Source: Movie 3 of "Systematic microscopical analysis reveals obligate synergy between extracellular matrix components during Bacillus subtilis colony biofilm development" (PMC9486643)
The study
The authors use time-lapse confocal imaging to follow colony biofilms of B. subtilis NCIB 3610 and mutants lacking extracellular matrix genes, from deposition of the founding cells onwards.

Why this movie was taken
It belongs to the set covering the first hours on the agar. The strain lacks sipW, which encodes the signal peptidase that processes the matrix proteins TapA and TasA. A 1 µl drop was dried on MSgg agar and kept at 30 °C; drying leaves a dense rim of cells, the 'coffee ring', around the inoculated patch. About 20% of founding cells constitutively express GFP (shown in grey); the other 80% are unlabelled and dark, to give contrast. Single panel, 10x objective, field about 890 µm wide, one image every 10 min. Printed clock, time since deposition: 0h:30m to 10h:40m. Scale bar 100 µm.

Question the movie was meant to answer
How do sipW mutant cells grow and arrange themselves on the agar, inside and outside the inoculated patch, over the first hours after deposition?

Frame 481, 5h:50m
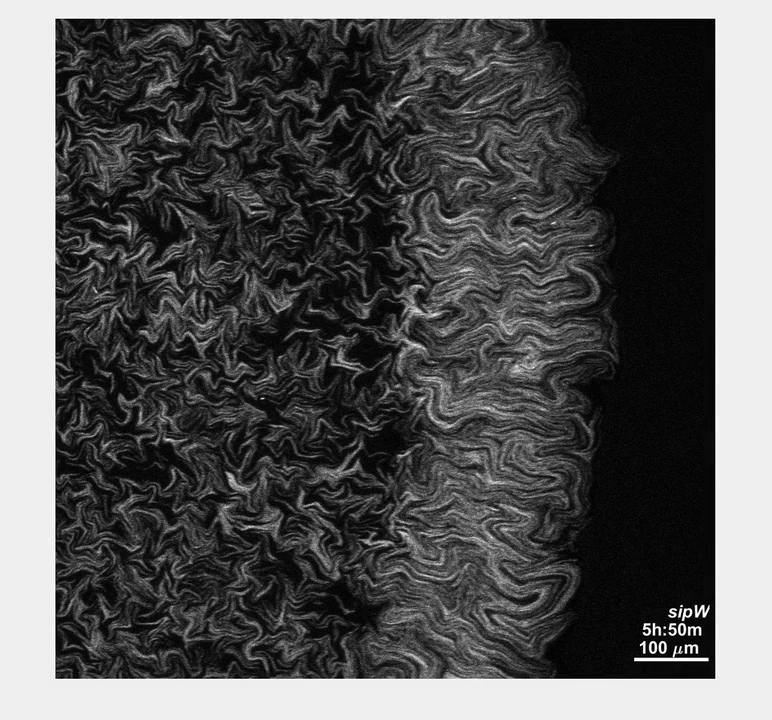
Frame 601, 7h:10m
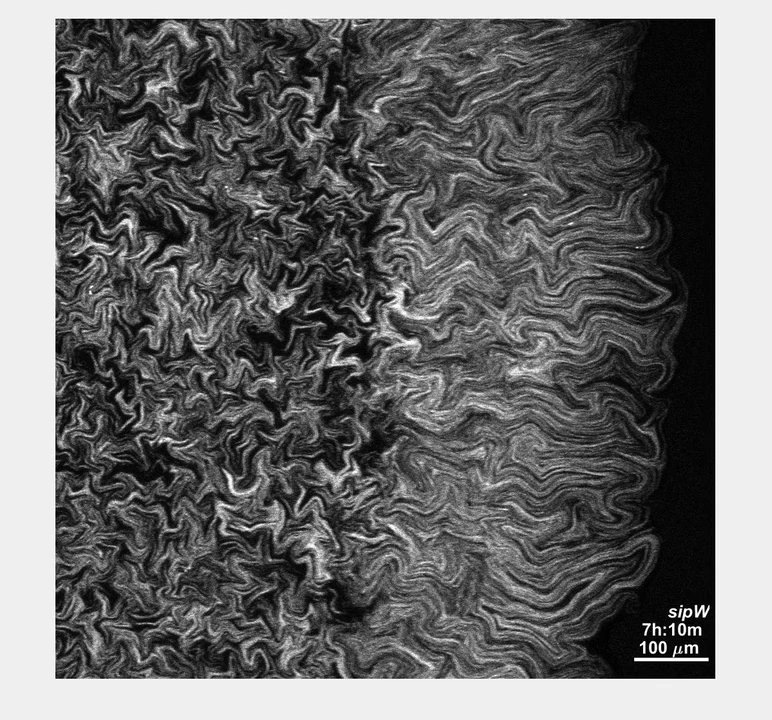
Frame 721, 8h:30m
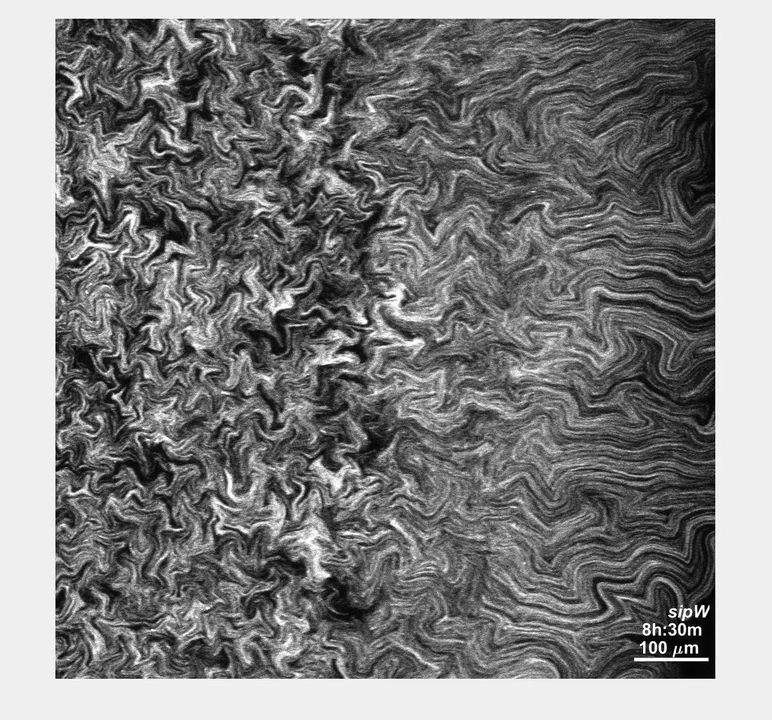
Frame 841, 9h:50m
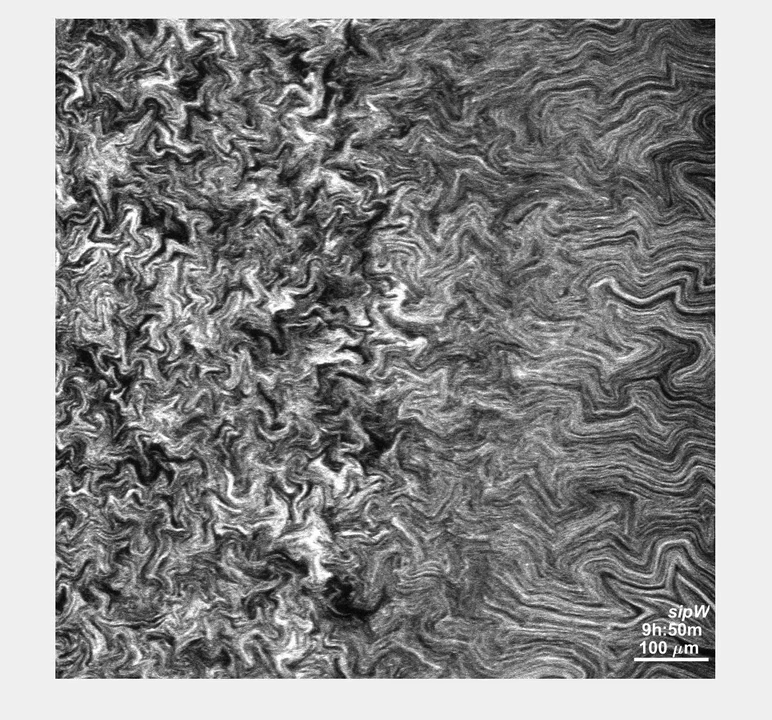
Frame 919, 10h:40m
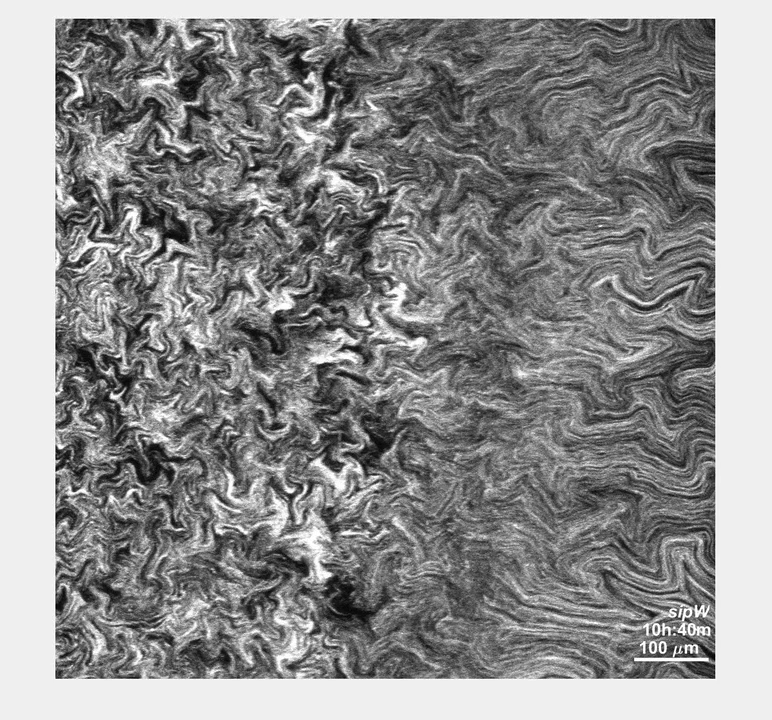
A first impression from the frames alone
One limb of the hairpin buckles first, on the side facing open agar, while the tip is still advancing. Seen: at 7h10m both limbs are only gently wavy. By 7h40m-8h0m the lower limb has large secondary folds, while the upper limb and the strands above it stay much straighter, and the hairpin tip is still moving outward. A stalled front is therefore not enough to explain the onset. Inference: the limb beside bare agar may have more nutrient and elongate faster than its partner. Because both limbs join at the tip, the extra length would have to fold. Alternatively both limbs grow equally, and the lower one folds because nothing supports it sideways.

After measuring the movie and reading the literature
One loop folds first on its open side
In one looped bundle of growing bacterial chains, the side facing an empty notch folded 10-20 minutes before and more deeply than the packed side without lengthening faster, but this was seen in one loop and did not hold as a rule along the colony front.

A sipW colony spreads as bundles of chained cells that loop out as hairpins. The first reader saw one hairpin's lower limb, beside an empty notch, fold while the tip still advanced, and offered two causes: faster growth on the notch side, or equal growth without sideways support.

What counts against a general rule comes first. Where outer and deeper strands could be paired, outer strands folded more in 8 of 13 sipW blocks (6 of 10 without this lobe) and 6 of 15 wild-type blocks: no better than chance. A wild-type hairpin beside a notch kept its notch-facing limb straight for 40 minutes, by eye. Packed strands deep inside also fold. Pooled sipW segments had suggested an edge effect, but they are not independent. The claim is therefore limited to one hairpin.

In that hairpin the folding is real. Strands seeded at 6h30 and carried forward by optical flow stayed on the bundles. The lower limb's contour-to-chord ratio rose from 1.01 to 1.15 by 7h50; the upper limb reached 1.07. Folding began at 7h00-7h20, when the tip moved fastest (1.5-1.7 um/min); it slowed only after about 7h50. One correction: the upper limb and the strands between fold too, aligned with the lower limb, 10-20 minutes later and less deeply.

The growth version fails here. From 6h30 to 7h50 the lower limb lengthened at 0.41-0.43/h and the upper at 0.49-0.51/h under three tracking settings; adding the fast-growing frontal face to the lower limb makes them equal. In wild type, outer strands did grow faster in 15 of 15 blocks, yet growth excess did not predict folding.

The cause is inferred, not seen. Lack of support fits, and one packed hairpin growing equally did not fold. But the lower limb's ends also separated more slowly, so compression imposed by the lobe's geometry is nearly as likely. Sideways support was not measured, and projected stacks hide folds out of the plane.

The source paper does not report this in the text, supplement text and Figs. 1-3 examined. Local buckling of growing B. subtilis chains and asymmetric secondary folding of edge loops are published (PMC6533293), as is growth-driven loop folding (PMC4403855). What remains new is small: one measured loop in which the limb that folds first is not the faster-growing one.

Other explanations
1. Faster growth of the notch-side limb (nutrients). Against, in this hairpin: 0.41-0.43 v 0.49-0.51/h; sipW pooled growth is level at 8-50 px (0.47-0.50/h). For, elsewhere: in WT outer strands grow faster in 15 of 15 blocks (median +0.14/h), yet do not fold more (6 of 15; correlation -0.03), so growth excess does not predict folding either. About 7%.
2. Imposed end-shortening by lobe geometry: the lower limb is oblique, the tip drifts up and the frontal face grows fastest, so the lower limb's ends separate slowly (chord 0.32 v 0.47/h). Chord deficit is also a consequence of folding, so the movie cannot separate this from lost support. About 35%.
3. Local property of the strand (thin bundle, earlier bends, patchy agar friction). Not tested; the mixed block counts fit it. About 15%.
4. Artefact. Folds are visible in raw frames and tracks overlay them; under 3%. Images are maximum projections of z-stacks, so out-of-plane length is invisible.

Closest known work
Nearest: PMC6533293 (opened), chaining B. subtilis. Same: growing chains buckle locally under friction-built stress, edge loops are unstable, secondary buckling folds a loop asymmetrically onto the colony edge, kink bands form. Differs: no growth comparison between the two limbs of one loop in the passages read. 
PMC4403855 (opened passages). Same: edge loops pushed out by growth; model in which compressed filaments undulate and fold, alignment resisting. Differs: no one-sided folding measured. 
PMC13506060 (not opened, abstract): bacterial chains buckling in liquid crystals. 
Left as new: one measured hairpin in which the limb that folds first is not the faster-growing one.

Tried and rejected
My first wider claim, that strands beside bare agar fold more at a common growth rate along the whole front, rested on pooled segments and was dropped after paired blocks gave 8/13 in sipW and 6/15 in WT. Counting the same blocks at overlapping times gives 18/26 in sipW (p = 0.04), but repeats the same tissue. My reading of WT as a weak repeat (pooled 10-12% v 5-6%) was dropped too. Also rejected: strand U1 (seed jumped strands); free-edge strand G growth (~0.30/h, tracking lag at sharp folds); tortuosities below 1 from smoothing (corrected); a run with no output; weak-smoothness flow; tasA outer 8 px (-0.02/h). Not done: tracing of other notch hairpins limb by limb, including the WT one, judged by eye only.

